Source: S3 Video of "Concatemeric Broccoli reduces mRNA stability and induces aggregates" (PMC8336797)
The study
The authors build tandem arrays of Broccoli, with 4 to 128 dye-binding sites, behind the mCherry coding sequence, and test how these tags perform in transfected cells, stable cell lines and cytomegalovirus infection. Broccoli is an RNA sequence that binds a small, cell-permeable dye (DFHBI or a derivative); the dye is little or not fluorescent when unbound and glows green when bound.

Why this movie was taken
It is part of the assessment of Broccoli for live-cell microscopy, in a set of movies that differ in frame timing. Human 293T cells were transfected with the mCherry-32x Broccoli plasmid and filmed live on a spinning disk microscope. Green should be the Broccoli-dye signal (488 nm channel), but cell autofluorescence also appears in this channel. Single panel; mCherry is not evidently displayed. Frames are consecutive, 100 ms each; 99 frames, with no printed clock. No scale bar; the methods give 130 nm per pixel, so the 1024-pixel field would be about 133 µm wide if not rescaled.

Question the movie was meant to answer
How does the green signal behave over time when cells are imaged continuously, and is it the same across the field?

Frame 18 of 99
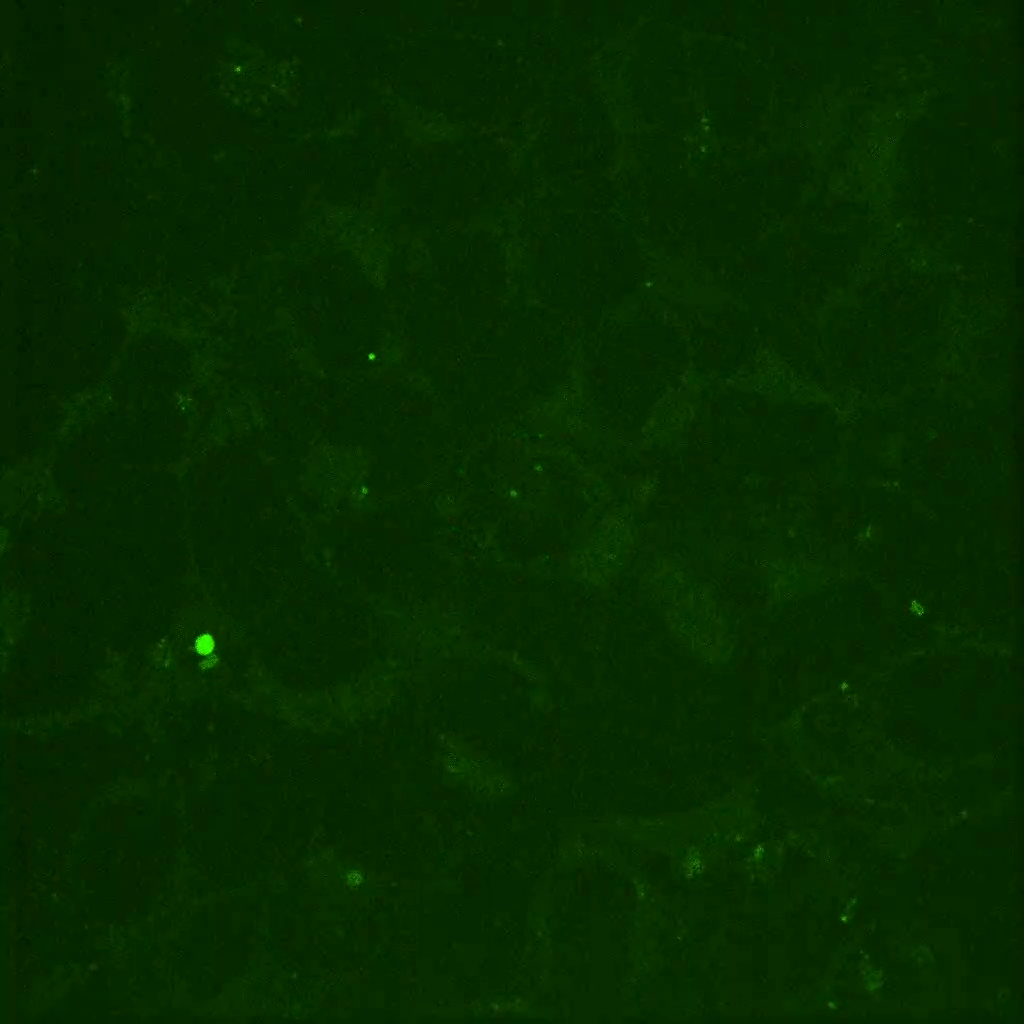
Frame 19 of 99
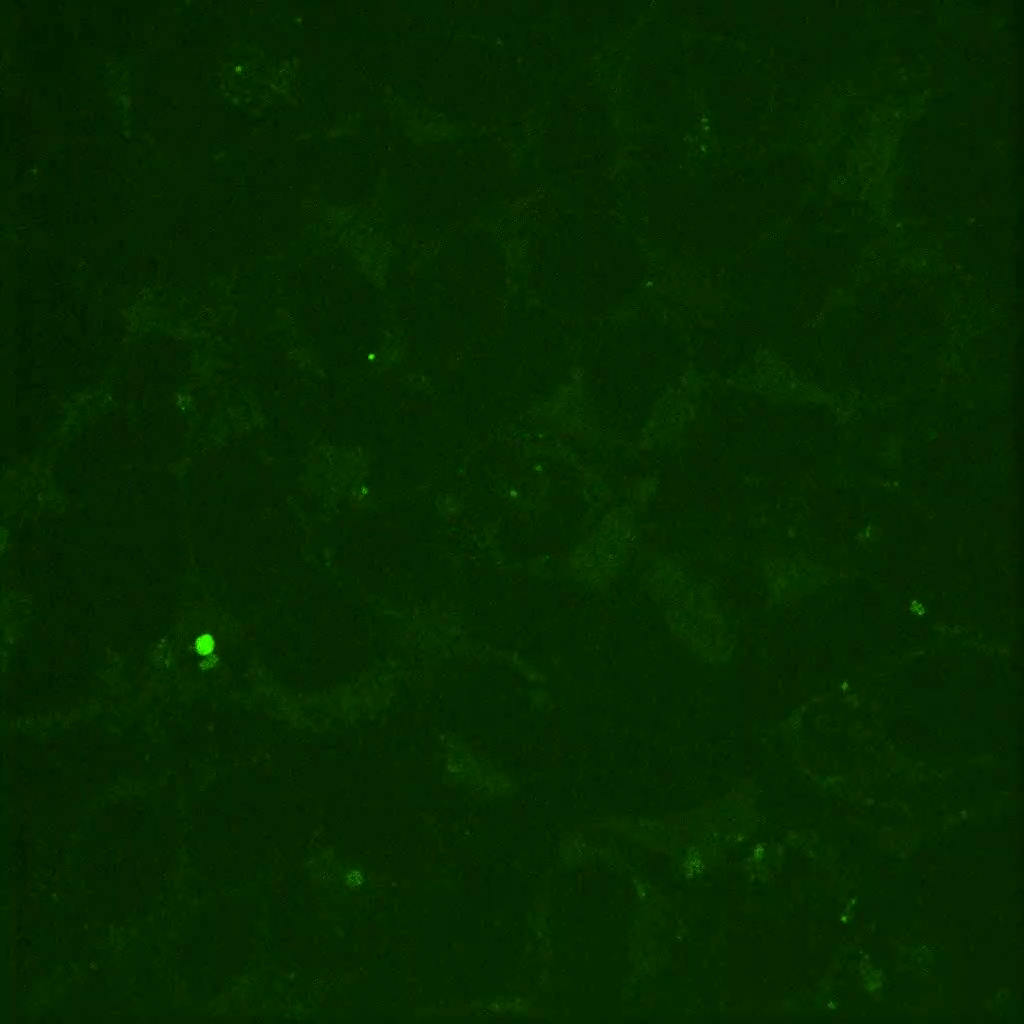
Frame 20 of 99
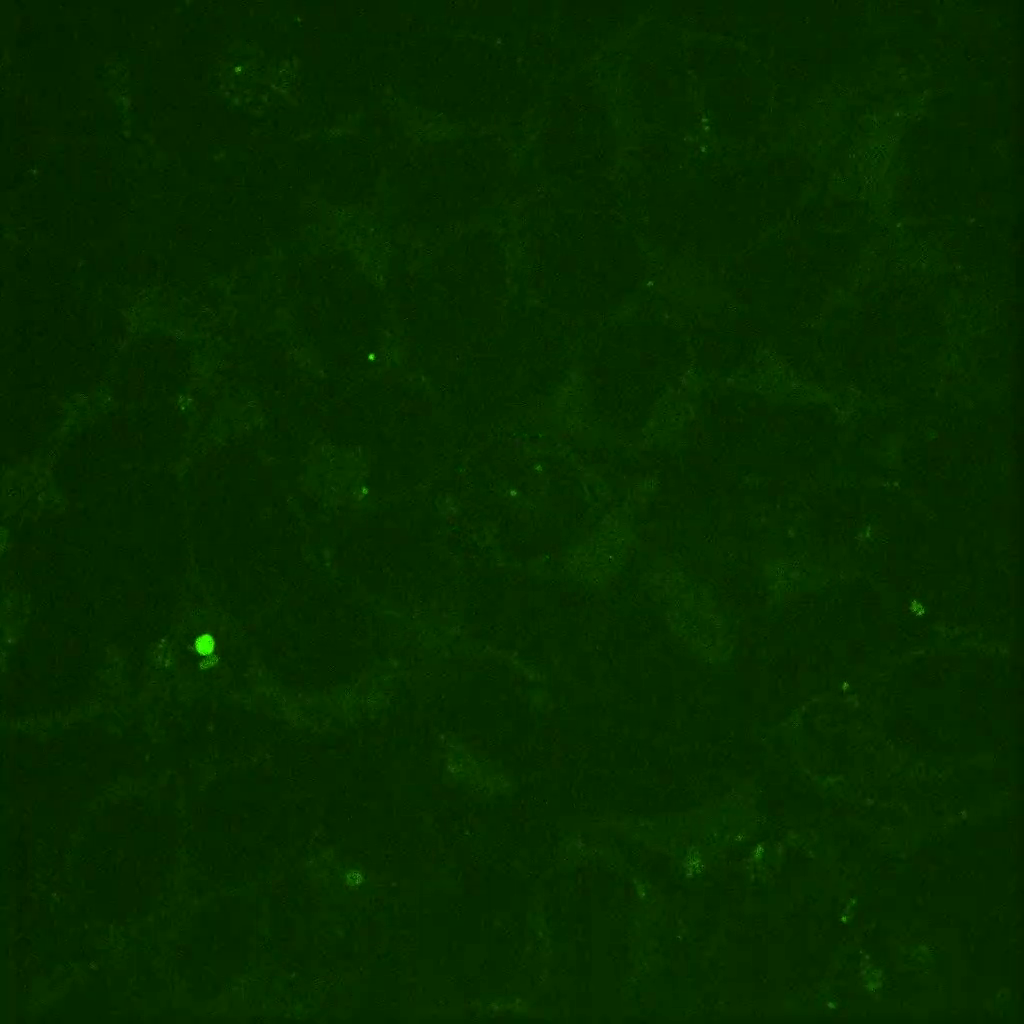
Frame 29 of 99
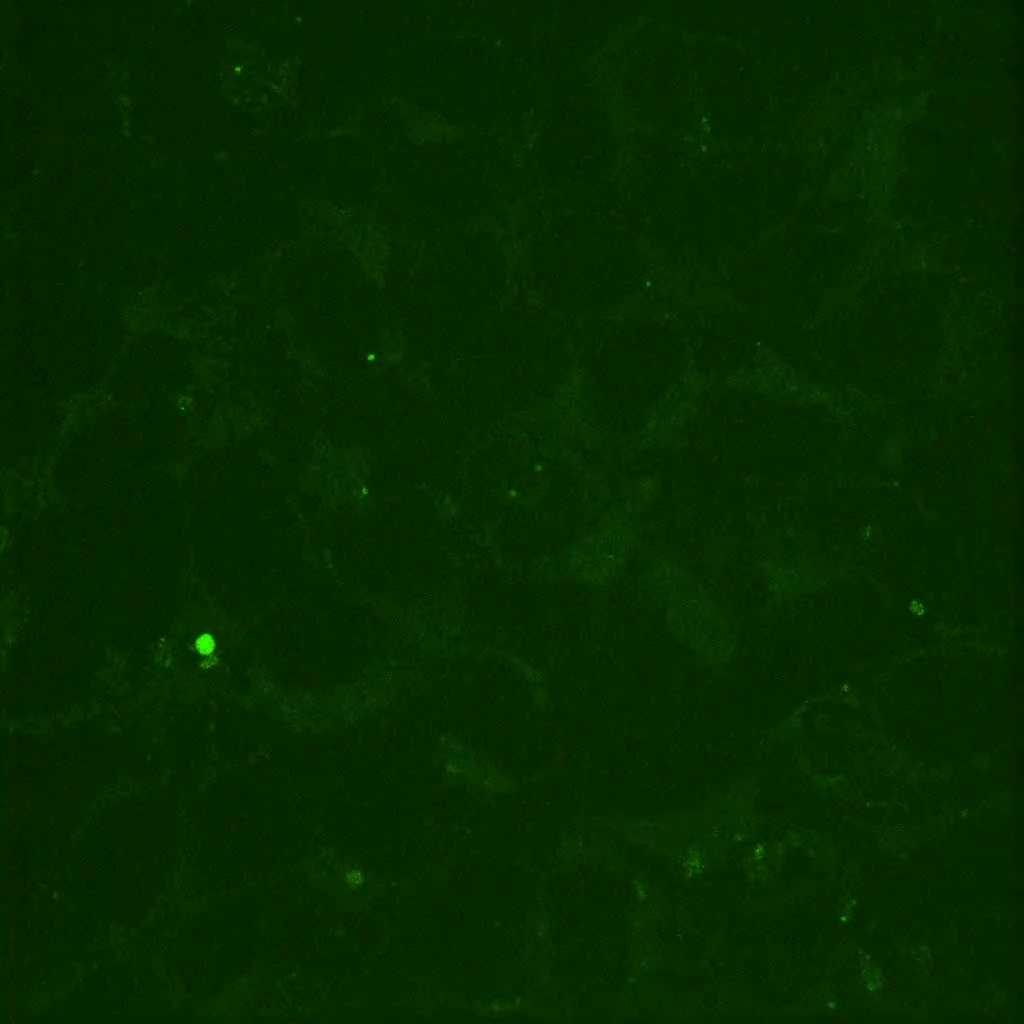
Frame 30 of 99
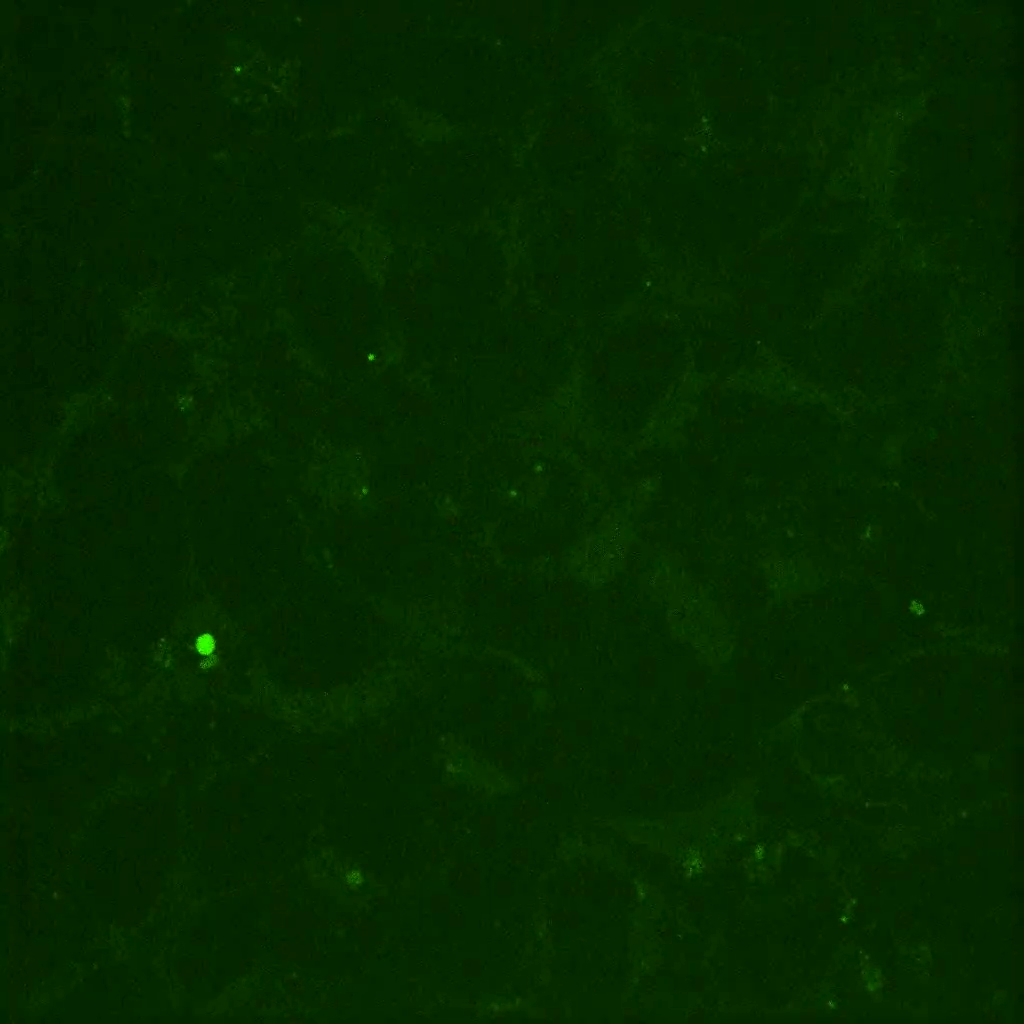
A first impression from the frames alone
No relighting during about 8 s of unbroken light. None of the dark puncta convincingly relights up to 9.8 s. The notes report that a companion movie, apparently of the same cell, kept a similar number of puncta lit with 7 s between exposures. Continuous light therefore seems to hold the sites dark while dark pauses allow renewal. Either each newly bound dye is switched off almost at once, or usable dye is depleted locally. The two explanations predict different dependence on light dose and dye concentration, and the answer would set the usable imaging duty cycle.

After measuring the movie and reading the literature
RNA glow needs dark pauses to return
Under unbroken blue light most glowing RNA spots in one cell fade in about half a second and stay dark, while in a second field the glow largely returned after a dark gap, a recovery that the authors and earlier work already put down to dye exchange.

What cannot be settled comes first. No movie changes laser power, dye dose or pause length, and the S3 puncta were not filmed again after bleaching. The cause of the missing relight is therefore inferred; the missing relight itself is seen.

In one S3 cell, 28 of 35 green Broccoli sites go dark under unbroken blue light, with a decay time of 0.42 s. The other seven persist or fade late. Of the 28, 27 show no return above noise and one crosses it barely. Artificial relights of one fifth of the starting signal are usually found; weaker ones could be missed. Counting over the whole cell, which allows for movement, gives 30 spots at the start and 2 at the end. No drift was found. The second continuous movie, S1, agrees: 195 of 197 bleached puncta do not rise above 40%.

Dark pauses change this. S4, the same field every 7 s, shows 21-40 spots in all 43 real images. Without renewal, image 20 should hold 1% of the signal; it holds 47%. Most spots move between images, so S4 cannot separate renewal from replacement. The other field can: S1 matches the start of S2. There, 6 of 6 bleached regions are back at 68-84% of starting grey level, and about 120 of 197 bleached puncta regain over 40% in place; about 77 do not. Display scales were not matched.

The reader proposed instant switching-off of each new dye, or local depletion. The first, read as a competition of rates, suffices. Four of six S2 regions and S4 give a refill time of 16-22 s; one region gives 35 s and one gives none. Against emptying in half a second, that predicts a lit fraction of 1.5-3.3%. S3 ends below this (upper bound 0.7%), which goes against the simple model and weakly favours depletion; S1 puncta end near 4%, which does not. All rates assume equal laser power and come from compressed video.

The paper already reports rapid bleaching, recovery attributed to dye exchange, and a 30 s pause for recovery. The nearest paper opened used 0.2 Hz pulses on Spinach arrays in bacteria so that fresh dye could rebind; another describes reversible escape of photo-isomerised dye. What is left as new is a set of rough rates from two fields. The observation is real, and its explanation is most likely ordinary and already known.

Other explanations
Depletion of usable dye, local or field-wide: about 10%, not excluded; the S3 shortfall favours it weakly, but the test (dye dose, part-field light) does not exist here. New puncta arriving rather than renewal: about 5% as main cause. In S4 only 23% of peaks lie within 2.5 px at the next exposure (null 5%), so S4 cannot separate renewal from replacement; S1 to S2 argues against it in that field, but the S3/S4 puncta themselves are untested. Irreversible bleaching or RNA damage: about 3% as main cause; the 77 of 197 puncta that did not regain 40%, and the fall in S2, allow a part (movement could also explain them). Focus, repeated frames or display artefact: about 2% for the loss itself; S4's repeated frames (43 real images in 293) do matter for counting and were removed.

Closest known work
Nearest opened: PMC4661537, tandem Spinach-DFHBI arrays in E. coli; 0.2 Hz pulsed light lets Spinach rebind a fluorogen after light-induced dissociation and regain fluorescence. Same principle and same 5 s interval as S2; differs in aptamer, organism and lack of the aggregates studied here. Left as new: only rough rates for 32x Broccoli in two 293T fields. PMC8016939 (opened): RNA-bound DFHBI photo-isomerises and escapes; the loss is reversible (citing Han 2013 and Wang 2013). PMC10313827 (opened): fast-exchanging RhoBAST probes avoid bleaching; different dye. PMC7090087 (opened by keyword): Broccoli arrays; no bleaching data in passages returned. PMC13714808 (opened by keyword): review of exchangeable probes; names Broccoli, no recovery data in passages returned. Not available: PMC3908778, Han 2013, and PMC5679246.

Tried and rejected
A first region of interest cut off the upper puncta (24 sites); redone with the whole cell (35 sites). The first registration script failed and was rerun. Matching S4 puncta between exposures, to prove in-place renewal, failed: most move, and the longest fixed chains sit near the persistent nuclear spots. S2 region (295,774) gave no usable recovery rate. A blob meant as a brightness reference between S3 and S4 read 8-11 in S3 and 11-52 in S4, so the scales could not be matched. Static spots used to match S1 and S2 also disagreed with one another. Peaks above threshold in S3 after frame 20 were mostly the persistent nuclear spot and weak texture, though each was not checked singly.

